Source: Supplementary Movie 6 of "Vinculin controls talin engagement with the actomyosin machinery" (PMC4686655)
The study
The authors express full-length or mutant talin in mouse kidney collecting duct cells lacking talin1 and talin2 (TKO cells), and test what individual talin and vinculin domains do in focal adhesions (FAs), the sites linking integrins to actin.

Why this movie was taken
It tests the talin rod domain R8, part of the central actin-binding region (R4-R8, ABS2), by fluorescence loss after photoactivation (FLAP). Left: full-length talin (TalinFL). Right: talin without R8 (TalinΔR8). Both carry photoactivatable GFP (grey), switched on in chosen regions by a 405 nm laser pulse; later signal comes from talin activated then. The coloured inset at the top right of each panel is a fluorescence intensity plot; its colour scale is not given. Spinning disk confocal. The first frame is labelled "Pre-activated"; images follow every 10 s for 5 min after activation, with a printed clock (min:s). Playback 5 frames/s. Scale bar 5 µm.

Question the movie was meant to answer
How does the photoactivated talin signal in FAs change over time, and does it differ between talin with and without R8?

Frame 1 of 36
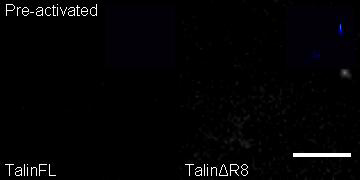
Talin is the main mechanical link in these focal adhesions: its head binds and activates β-integrin tails, while its long rod of helical bundles reaches actin directly and, when stretched by actomyosin, exposes sites that recruit vinculin and so more actin. Because these kidney cells lack talin1 and talin2, their adhesions should depend on the construct supplied, either full-length talin or talin missing R8, a domain in the central actin-binding region ABS2. Individual talin molecules constantly bind and leave adhesions. Lighting up only those present at one moment turns later signal loss into a readout of how long they stay, since dark molecules replace those that leave. If R8 helps hold talin in place, probably through actin, ΔR8 should fade faster; if not, the two should fade alike.

For now the talin pool is essentially invisible, because its photoactivatable GFP has not been switched on. The TalinFL cell is dark, and the ΔR8 field shows only faint speckle and one small spot, also a weak peak in its intensity plot, which cannot be placed inside or outside the unseen cell and may be debris, autofluorescence or a little prematurely activated talin. Darkness therefore does not mean adhesions are absent, and this baseline says nothing yet about turnover.

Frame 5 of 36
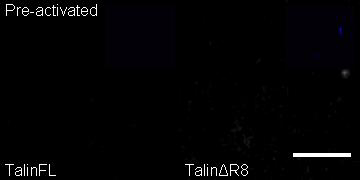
The talin pool in both cells is still dark: no adhesion-shaped signal has appeared in either the TalinFL or the ΔR8 cell. The first three "Pre-activated" images are one held image, and only the last two differ from it, so at most three exposures test whether the imaging light alone switches on the photoactivatable GFP. Within that short test it does not, to any visible extent. Signal that appears after the 405 nm pulse can then be credited almost entirely to talin activated at that moment.

The small spot in the ΔR8 field stays in place, but it and the surrounding speckle grow fainter over the last two images, and the weak peak in the intensity plot sinks with them. This should not be read as ΔR8 leaving adhesions, since no defined pool has yet been marked; slight bleaching, noise or video compression could explain it. Talin is presumably exchanging at adhesions already, but unlit molecules replacing unlit ones leave no trace.

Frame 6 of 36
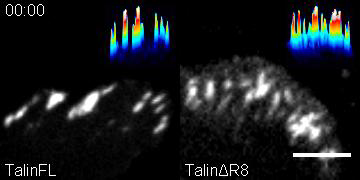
The 405 nm pulse has marked the talin present at this moment, and both constructs prove to be concentrated in elongated adhesions near the cell edge. This sudden appearance is existing talin lighting up, not a burst of recruitment. R8 is therefore not needed for talin to reach adhesions, presumably because the integrin-binding head and the other actin-binding sites remain.

TalinFL sits in discrete, dense adhesions over a cell body with only a very faint haze, whereas ΔR8 forms a much stronger haze filling the cell margin between adhesions. That haze could be talin that is unbound or loosely membrane-associated, perhaps because ΔR8 is held less firmly, but expression level, activated area or display scaling could also produce it. The tallest intensity peaks start at similar heights partly because the brightest adhesions in both cells are at the display ceiling, so their true starting amounts are unknown and their first losses will be hidden.

The small spot seen earlier now lies outside the ΔR8 cell's visible edge, so it is probably debris rather than prematurely activated talin in an adhesion.

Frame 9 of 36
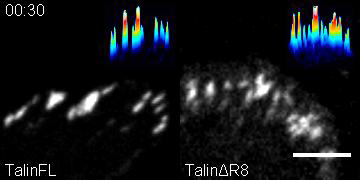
Unbound lit talin is clearing from both cells, and talin lacking R8 is already dimming at several adhesions while full-length talin is mostly held in place. TalinFL adhesions keep their shapes and about 80-95% of their signal after 30 s, so most of the marked molecules are still bound. In the ΔR8 cell, the clustered adhesions at the side of the margin lose about a fifth and several small neighbouring adhesions about a quarter, yet the large central one stays at the display ceiling, which would hide early loss.

The ΔR8 haze thins step by step, most clearly toward the cell edge, where it falls by about two-thirds; the much fainter haze in the TalinFL cell body clears about as fast. The ΔR8 haze therefore looks like a larger unbound or weakly bound pool rather than one that moves unusually slowly. Because it overlies the adhesions, its loss explains much of their dimming so far.

In the TalinFL cell a faint streak has also formed along the opposite cell edge, brightening while the body around it darkens. This fits mobile lit talin being captured by unlit adhesions there, a sign that exchange runs both ways.

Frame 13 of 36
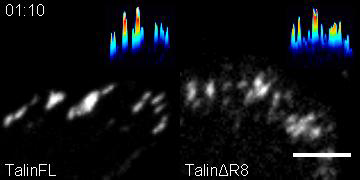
Marked talin keeps leaving adhesions in both cells. In the ΔR8 cell the loss now reaches the large central adhesion, whose bright core dims and begins to look split; the side cluster and the two adhesions at the other end of the row also weaken, and two small neighbours fall to less than half their starting signal, near the level of the thinning haze. Their positions barely change, which fits dark talin replacing lit talin within standing adhesions, although disassembly would look similar because unlit talin is invisible.

Full-length talin is exchanging too: its smaller adhesions have lost 20-30% while keeping their shapes, and the two largest about 15%, a figure that display clipping makes too low. Once the local haze is allowed for, the larger ΔR8 adhesions have lost only a similar 15-30%, though they too started clipped. The clear excess loss is so far confined to the small ΔR8 adhesions, so faster release without R8 is likely but not yet secure.

The faint streak at the far edge of the TalinFL cell has brightened further, so released or unbound lit talin is probably still being captured there.

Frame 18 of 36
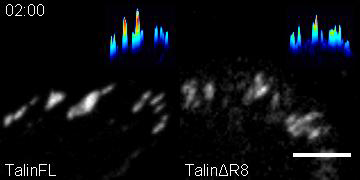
Talin without R8 is now leaving adhesions faster than full-length talin, and the loss can no longer be put down mainly to the haze. The haze between ΔR8 adhesions is weak, yet the central adhesion loses about a quarter of its signal over this interval and the end pair and side cluster about 15-20%, so molecules bound within the adhesions are probably being released. Brightness flickers between time points, but the downward trend continues. About half of the initial signal remains in these larger adhesions after 2 min, so R8 is not the only thing holding talin there; the head and other rod domains presumably contribute.

The side cluster stands out as oblique streaks, probably closely packed adhesions revealed as the background clears. The central adhesion's two lobes vary in distinctness between time points, so its earlier "split" need not mean fragmentation.

Full-length talin keeps its adhesion pattern but has lost 25-40% by now, including from the two tallest peaks as they drop below the display ceiling. This fits slow exchange, although modest bleaching could contribute. The streak at the far edge of the TalinFL cell is near its brightest, about twice its level at activation.

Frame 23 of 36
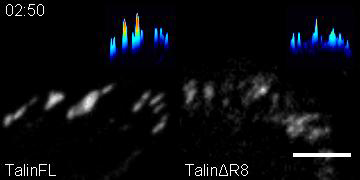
Talin lacking R8 continues to drain from its adhesions, losing roughly 10-30% of the remaining signal in 50 s, while full-length talin loses about 10%. The end pair and the side cluster fade, and the cluster's oblique streaks blur. The loss is clearest in the central adhesion, where the lobe nearer the cell edge drops by about half while a small core persists, so talin may be held unequally within one adhesion. That core dips and partly recovers; with no further activation, noise or focus is likelier than real gain, although lit talin could rebind.

The absolute fall per minute is becoming smaller, but the fraction lost is not, so nothing here requires a separate, firmly held ΔR8 pool: one population leaving at a constant rate would look the same.

Full-length talin keeps sharply outlined adhesions, and its tallest peak also falls a little. Single peaks are poor judges, since that drop is close to the one in the central ΔR8 core; over whole adhesions, the central ΔR8 site loses about three times the fraction lost by the largest TalinFL one.

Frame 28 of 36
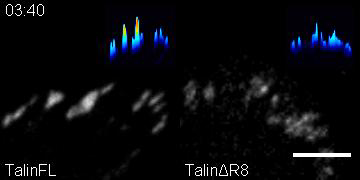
Talin lacking R8 is still being released, and the clearest loss is now in the end pair of adhesions, which drop by about a quarter to a third while their outlines turn patchy. The central adhesion and side cluster flicker between time points, but averaged over the whole adhesion each still falls by about 15%. Their positions hold, so the adhesion sites probably persist while dark talin replaces lit talin.

Full-length talin also loses about 6-17% from its adhesions, most smoothly in its two tallest peaks, while every adhesion keeps its outline. Slow release or bleaching would both do this.

Over this interval, then, only the end pair clearly outpaces full-length talin; the central adhesion and cluster lose about the same fraction as it does. The case for weaker retention without R8 rests on the longer time course: about a third of the starting signal is left in the large ΔR8 adhesions, against half to 60% in the TalinFL ones.

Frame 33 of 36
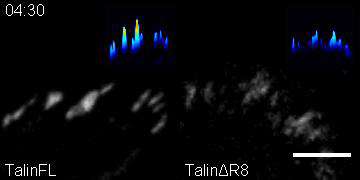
Talin lacking R8 is now being lost from the last bright spot in its central adhesion. That spot falls by about a quarter over the interval, leaving a core no brighter than the side cluster. The adhesion's total signal hardly changes, however, so the lit talin is spread more evenly rather than gone; a slight focus change could do this as well as release from the core. The inner member of the end pair falls by more than a third and the patch beside the side cluster weakens, while the cluster only fluctuates. The ragged outlines probably reflect how few lit molecules remain rather than adhesions breaking up, but this label cannot exclude some disassembly.

Full-length talin loses a further 7-18%, from its small adhesions as well as its two tallest peaks, yet every adhesion stays sharply outlined. After 4.5 min about half of its starting signal is still in place, against 20-30% in the large ΔR8 adhesions. This supports R8 prolonging talin's stay, with the caveat that this is one cell of each kind.

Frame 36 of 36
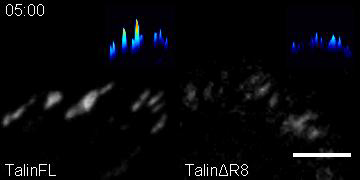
By 5 min, full-length talin has lost half or more of its marked signal, while talin lacking R8 has largely been released: about 40-50% remains in TalinFL adhesions, against roughly 15-25% in the large ΔR8 ones and still less in some small ones. TalinFL barely changes over this last half-minute, with its adhesions sharply outlined and its peaks nearly level, but so short a stretch cannot exclude bleaching over the whole movie. In a companion movie of the study, full-length talin locked in place by active vinculin keeps about 80% of its signal over 5 min, so bleaching is probably modest if illumination was alike. In the ΔR8 cell, both members of the end pair lose signal, the central adhesion thins toward the cell edge to a small streak, and the patch beside the side cluster almost disappears. The cluster's own peaks mostly flicker.

R8 therefore appears to slow talin's release. In the crystal structure R8 is inserted in a loop of R7 (PMC4938799), so its removal need not break the rod; lost contacts with actin, vinculin or other partners are likelier causes. Actin is favoured by another companion movie, in which full-length talin with a mutated ABS2 also fades faster. With one cell each, this movie alone cannot choose among them, nor fully exclude some ΔR8 adhesion disassembly.

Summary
Talin ties integrins to actin, but its individual molecules come and go while the adhesion stands. Before activation both talin pools were dark. At 0:00 the 405 nm pulse revealed full-length talin and ΔR8 already concentrated in elongated adhesions near the cell edge, so R8 is not required for talin to reach them. ΔR8 also formed a haze between adhesions, much stronger than the one in the TalinFL cell.

By 0:30 the haze was clearing in both cells, ΔR8 was dimming at several adhesions, and a faint streak of lit full-length talin had formed at the opposite edge of its cell. By 1:10 much of the difference between the cells could still be put down to haze and display clipping, except in small ΔR8 adhesions, which had lost about half. From 1:10 to 2:50 the large ΔR8 adhesions also faded faster, after most of the haze had gone, which points to release of bound molecules. At 5:00 ΔR8 persisted only as dim, ragged patches with about 15-25% of their starting signal, whereas full-length talin kept about 40-50% in sharply outlined adhesions. Dark talin presumably replaced the marked molecules, although unlit talin cannot be seen.

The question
Photoactivated talin declines in both cells, but faster and further without R8. Comparing 0:00 (frame 6) with 2:00, 3:40 and 5:00 (frames 18, 28, 36) shows this best. Once below the display ceiling and with local haze subtracted, signal halves in roughly 2-3.5 min in the large ΔR8 adhesions and in roughly 4-5.5 min in the TalinFL ones. R8 therefore probably prolongs talin's stay in adhesions.

The movie answers partly. The difference in these two cells is clear, but there is one cell of each kind, the brightest adhesions start clipped, haze adds to early ΔR8 loss, and bleaching and adhesion disassembly are not excluded. These half-times are rough estimates from a compressed movie. It does not show whether actin, vinculin or another partner is responsible, although a companion movie in which mutating ABS2 in full-length talin also speeds the loss favours actin.

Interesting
First, the ΔR8 haze is stronger than the TalinFL haze but clears at a similar pace: toward the cell edge it falls by about two-thirds in 30 s, as does the faint TalinFL haze. It may be a larger unbound or weakly bound pool, as expected if ΔR8 is held less well, or simply higher expression or a wider activated area. Confidence is moderate that the haze is real, low on its cause; expression-matched cells and single-molecule tracking could test it.

Second, ΔR8 loss is uneven: two small adhesions near the central one faded early, while another small neighbour and a streak in the central adhesion lasted to 5:00. Local tension or adhesion age may set talin's stay. Confidence is moderate, because flicker and clipping interfere; FLAP with a tension sensor and a second, constant adhesion marker would help, and would also expose disassembly.

Third, a faint streak along the opposite edge of the TalinFL cell gains signal after the pulse: it is barely present at 0:00, visible by 0:20, about doubles by 1:50, then slowly fades. Because it brightens while its surroundings darken, a clearing background cannot explain it; mobile lit talin was probably captured by adhesions outside the activated region, so talin can be reused. Confidence is moderate, as the signal is weak and a focus change is possible; activating a single adhesion and imaging distant ones would test it.

